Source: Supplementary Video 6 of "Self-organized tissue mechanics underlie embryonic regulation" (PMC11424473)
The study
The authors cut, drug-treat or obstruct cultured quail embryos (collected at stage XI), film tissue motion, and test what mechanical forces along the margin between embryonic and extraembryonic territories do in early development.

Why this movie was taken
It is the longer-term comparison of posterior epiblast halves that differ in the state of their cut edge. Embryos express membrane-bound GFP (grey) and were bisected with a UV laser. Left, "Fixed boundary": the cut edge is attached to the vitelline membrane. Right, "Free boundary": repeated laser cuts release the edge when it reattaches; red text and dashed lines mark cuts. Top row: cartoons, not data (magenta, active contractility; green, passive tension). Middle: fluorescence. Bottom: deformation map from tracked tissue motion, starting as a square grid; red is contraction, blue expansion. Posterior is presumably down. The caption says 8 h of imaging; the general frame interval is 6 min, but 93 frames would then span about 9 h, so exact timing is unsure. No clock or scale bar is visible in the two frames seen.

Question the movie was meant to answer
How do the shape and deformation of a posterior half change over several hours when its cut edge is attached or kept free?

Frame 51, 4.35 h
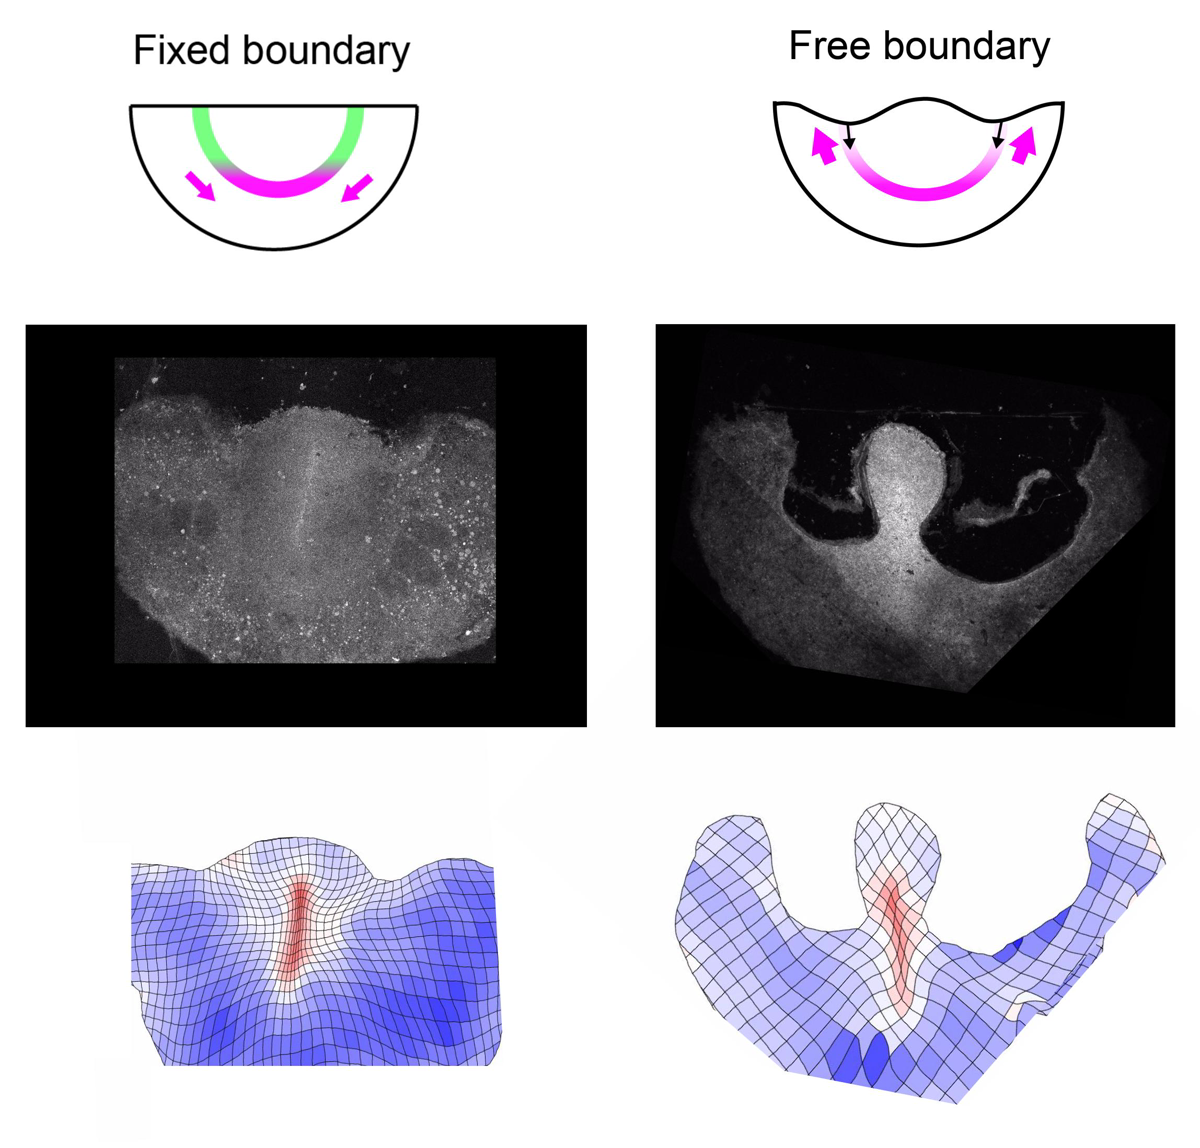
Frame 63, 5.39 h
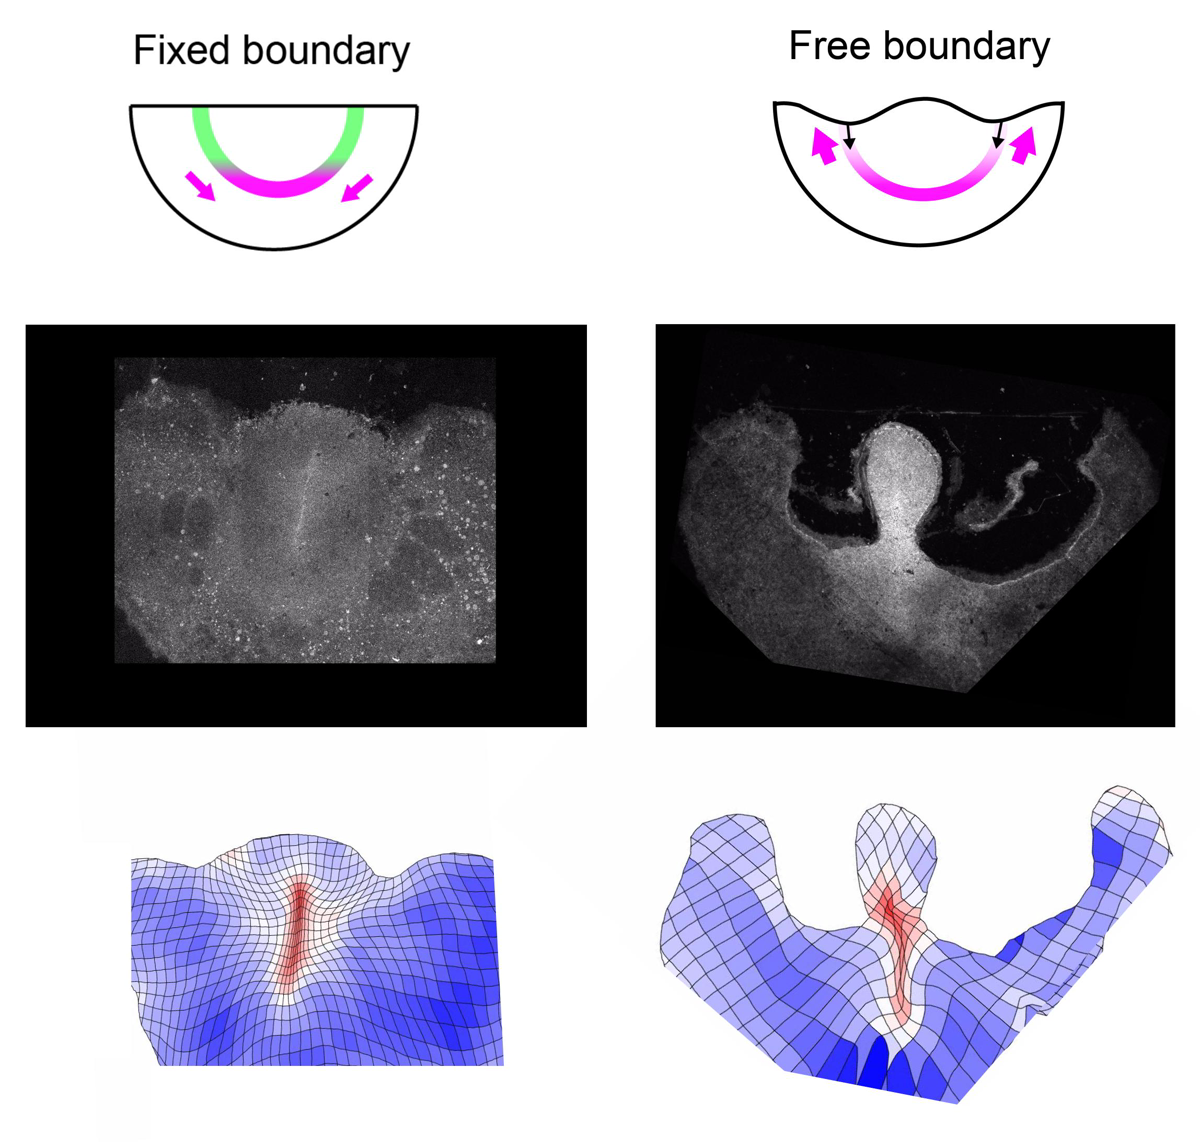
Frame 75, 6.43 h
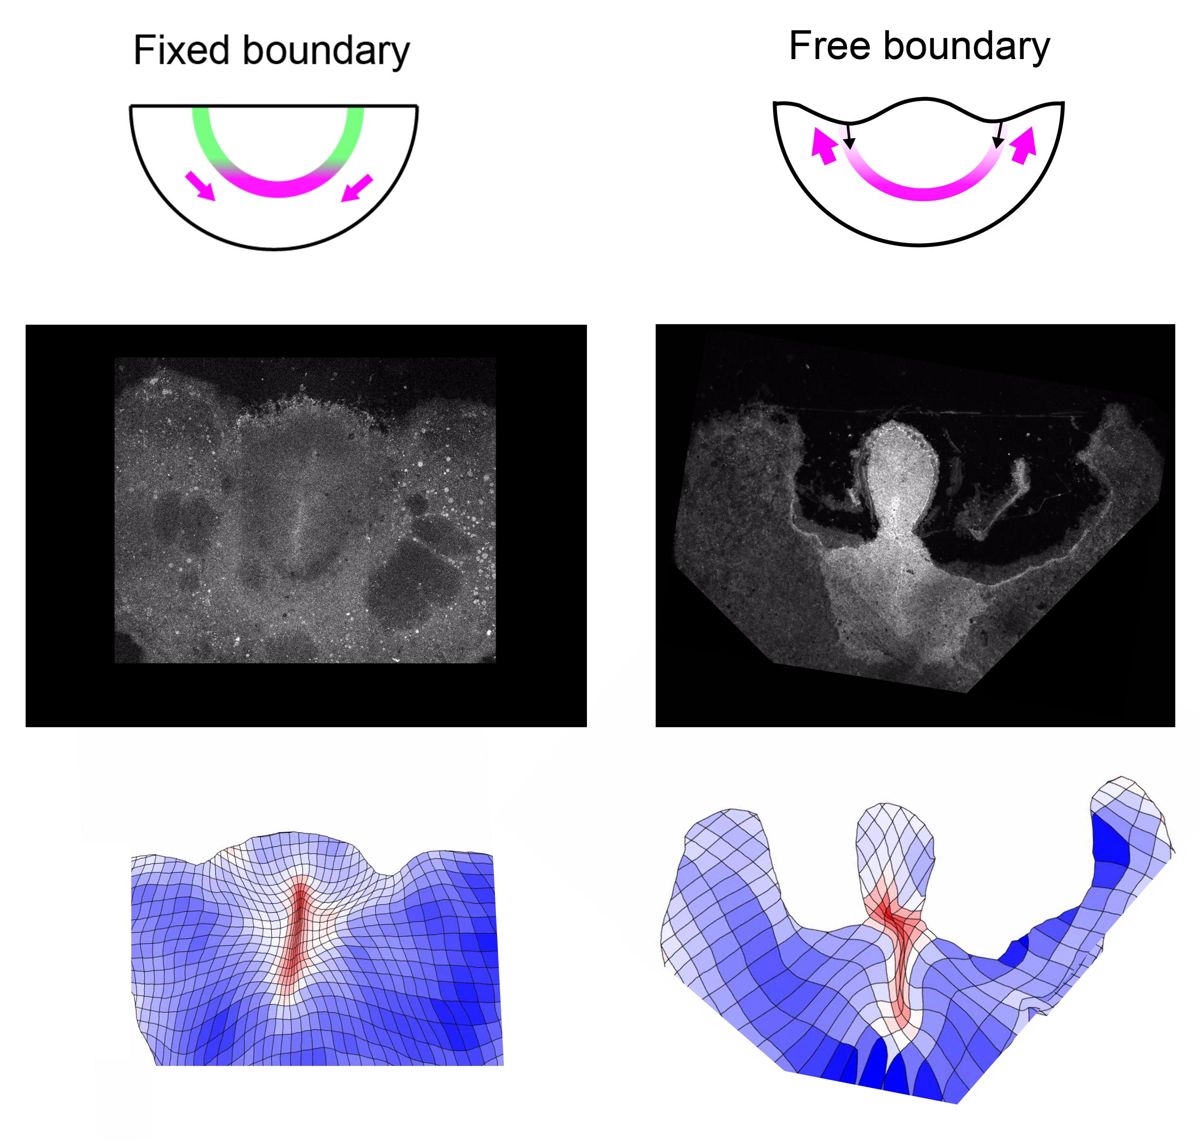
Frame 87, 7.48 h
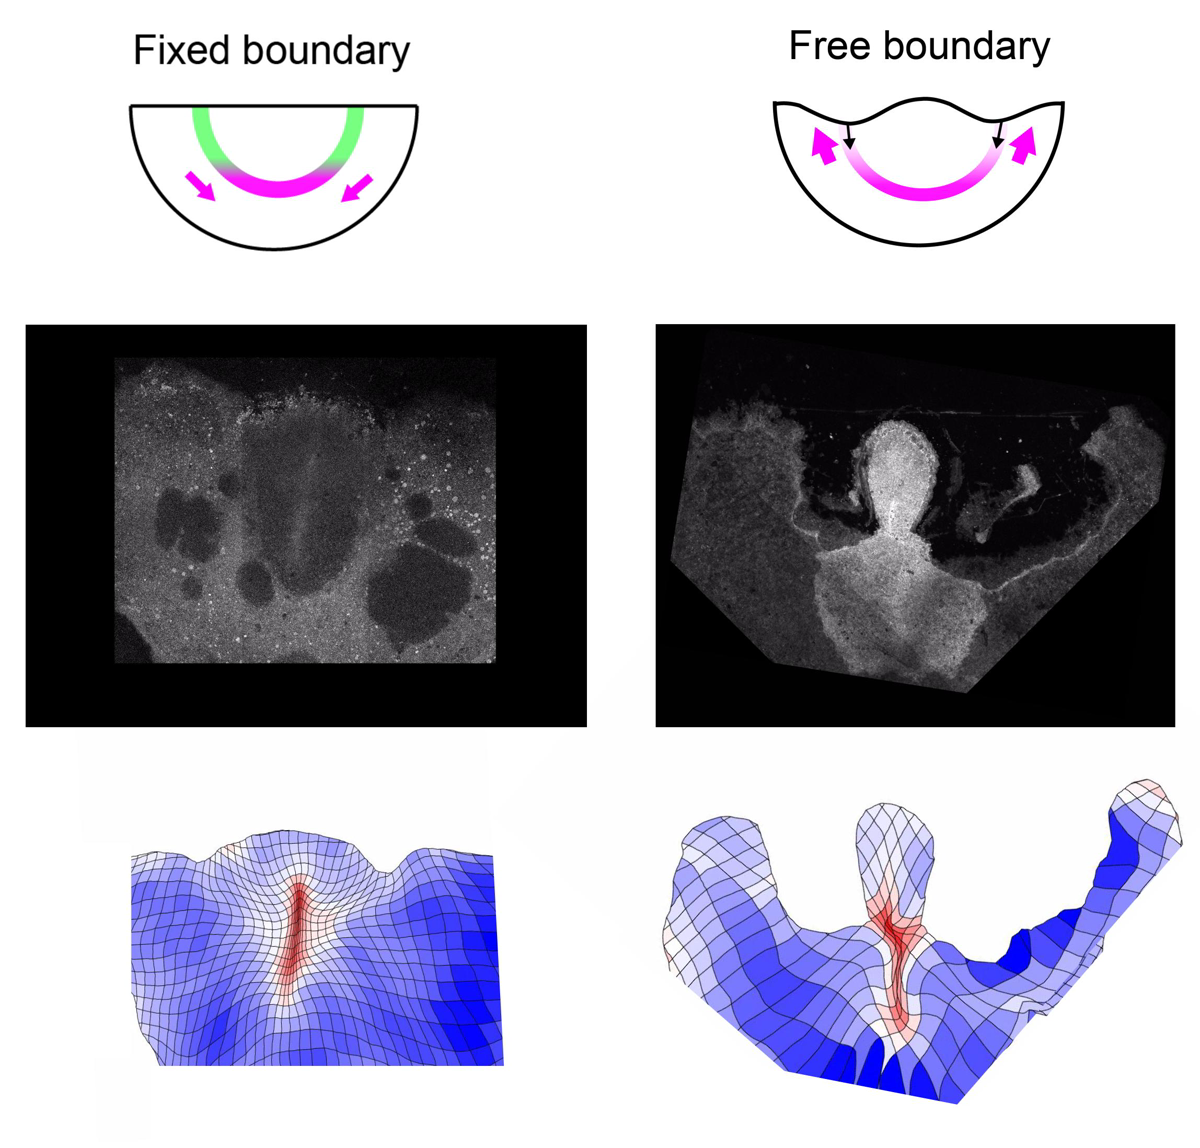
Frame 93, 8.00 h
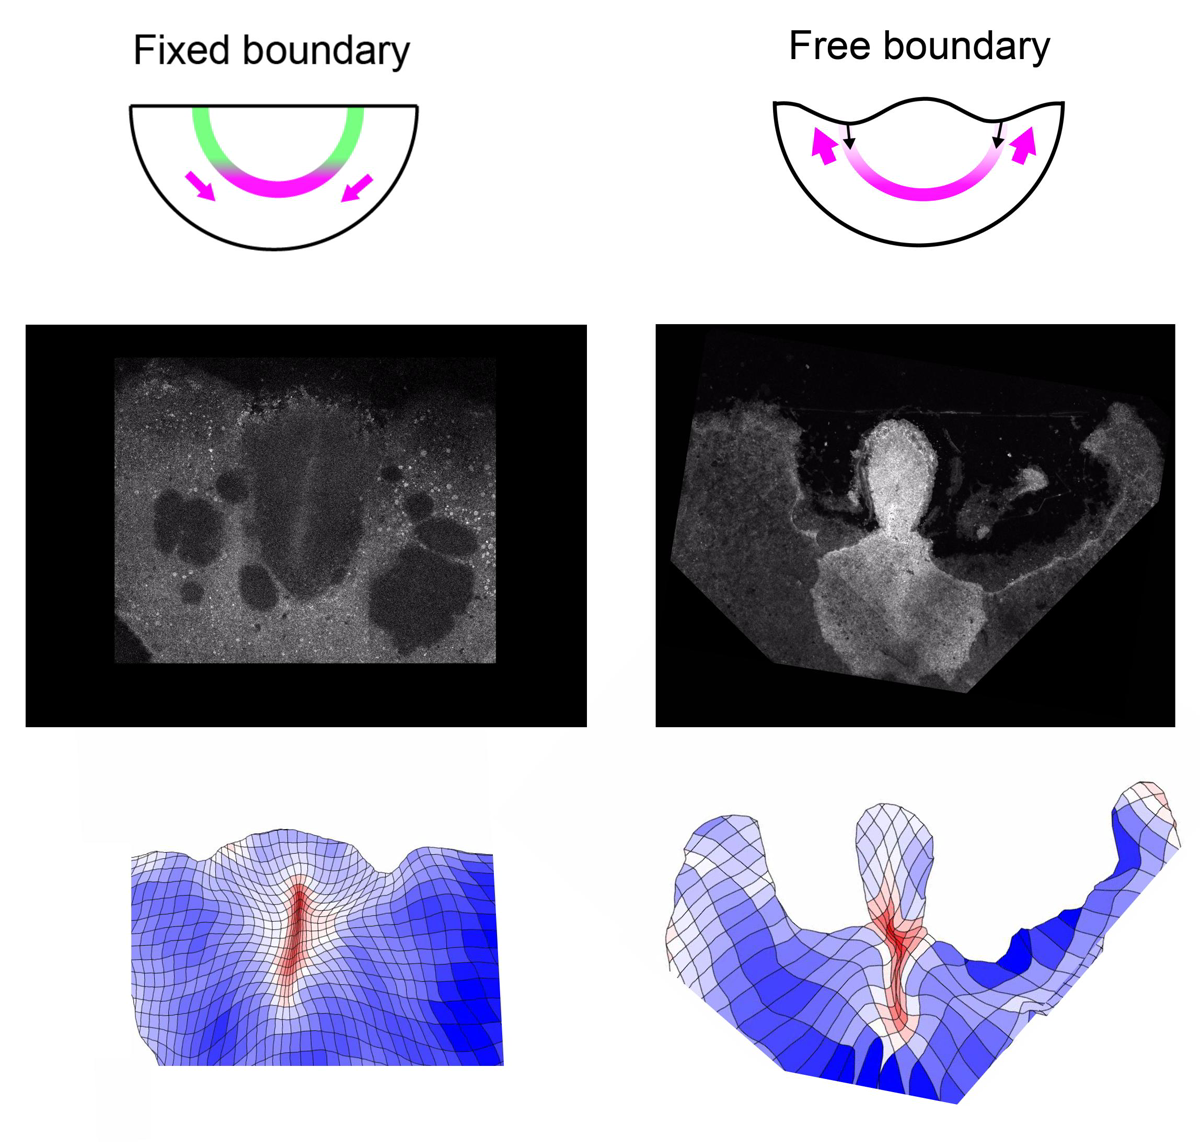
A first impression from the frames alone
Cut flank edges grow a crawling fringe but the embryonic dome rim does not. Frames: from about 4.8 h a dim sheet appears ahead of the bright edge line in both indentations and widens to the end. The dome rim, cut along its sides in the same operation, stays compact with no comparable fringe. The attached half's bulge rim does creep anteriorly, so a simple rule that embryonic edges cannot crawl fails. Established: the normal extraembryonic edge crawls on the vitelline membrane. Inference: the ability to turn a fresh cut into a migratory edge may depend on territory, on membrane contact (the dome may be lifted) or on local tension. This would decide where a posterior half re-anchors, and so how margin pull is resisted.

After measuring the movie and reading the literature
Cut outer edges crawl; embryonic edge hardly does
In one half quail embryo cut with a laser, both outer (extraembryonic) edges grew a thin advancing sheet while the embryonic edge between them barely moved, much as expected from the known grip of outer tissue on the vitelline membrane.

The cause is untested here: no cut lies wholly inside one territory, and there are no z-sections, territory markers or actin stain. What follows is a seen difference and an inferred reason.

In one posterior half of a quail embryo, cut free and cut again after it stuck down, both extraembryonic flanks recoiled until frames 48-52 and then reversed. On the right a dim sheet grew ahead of the bright edge line from 4-6 to 23-35 px wide, carrying the outer edge 20-27 px forward. The dome top moved 4 px and its right side kept retreating, with no widening sheet at any gain. The first reader's observation holds, though the fringe starts before frame 56 and a small one had formed before the second cut.

One extraembryonic piece, detached by the second cut, spread by 58%, so spreading needs no push from the parent tissue. The left piece stayed flat until the fringe reached it. A strip beside the dome did not change, but it may be laser-killed. Such strips also show that the dome had been touching the membrane.

I checked 11 cut halves in all. Faster flanks than centre are clear in 6 of 7 long recordings and in 0 of 4 short ones; the exception among the long ones, treated with H1152, is one-sided. In Video 4 the anterior centre later catches up. The dim fringe itself is recognised only in this half. The flank advantage is therefore a late tendency, and embryonic edges creep 3-14 px; it is a difference of degree.

The likeliest cause is that extraembryonic tissue grips and crawls on the membrane better than embryonic epiblast. Pull from the contracting dome probably contributes, although the centre was also slow in one half where contraction should be reduced. Laser damage and loss of membrane contact are not excluded.

Most of this is expected. The source paper describes migration of blastoderm edges, reattachment and recuts, and its Extended Data Fig. 6d shows this embryo with an early fringe. Figs 3 and 4 and Extended Data Fig. 5 add no comparison of edges. Chick area opaca explants attach along new cuts, limited by region at later stages but at all edges when young; the last point weakens a pure region rule. What is left is a live side-by-side case. That the flanks do most of the re-anchoring is conjecture. Clock times are unreliable: the figure puts the second cut at 5 h, not 2.8 h.

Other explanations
1) Local tension: the contracting dome drags its own rim inward. For: right rim retreats throughout. Against: dome top nearly static yet no fringe; slow centre persists in one H1152 half. About 0.2 as main cause, likely contributory. 2) Laser damage or debris: dome sides show repeated cut tracks and strips; the inert strip may be dead tissue. Against: dome top was not in the second cut and still has no fringe; centres lag in other halves. About 0.1. 3) Dome lifted off the membrane: no z data. Before the second cut its sides stay fixed over frames 12-35 and strips stick, so it touched then; afterwards unknown. About 0.1. 4) Display artefact hiding a dome fringe: rejected, intensity just outside the dome is 6-8 at frame 93. 5) The fringe is a deeper layer or a thinned sheet rather than actively crawling epithelium: cannot be told; 'crawling' is inferred from advance and ragged protrusions.

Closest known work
Nearest: PMC13547755 (opened in part): chick area opaca explants on vitelline membrane; HH3 explants attach along all newly cut edges and spread more, HH6 only along distal edges; adhesion is called intrinsic to region, not simply gained by facing free space, citing earlier explant work. Same: fresh extraembryonic cuts become adherent, spreading edges. Differs: chick, excised pieces, 16 h end point, no embryonic-epiblast explant in the passages read. Left as new: only a live side-by-side view of both edge types in one quail half. PMC9490332 (opened in passages): normal chick edge cells crawl with lamellipodia and filopodia; not cuts. PMC11785533 (opened in passages): only edge cells attach to the membrane and migrate; why only these is called unknown. PMC11424473: source paper.

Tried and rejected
Drift: sub-pixel to frame 80. Hidden dome fringe: gain 6 and profiles show none. Box and component areas of the right dome strip were discarded because the moving dome enters them; the fixed-row profile was used. The left remnant is not used as evidence: its box area is flat to frame 74 (632 to 691) and later rises only as the flank fringe reaches it. A strict 'embryonic edges cannot move' rule is rejected. A general 'all cut halves' claim was dropped because short recordings do not show it. Column measurements do not follow the tissue, so outer flank columns include sideways spreading.

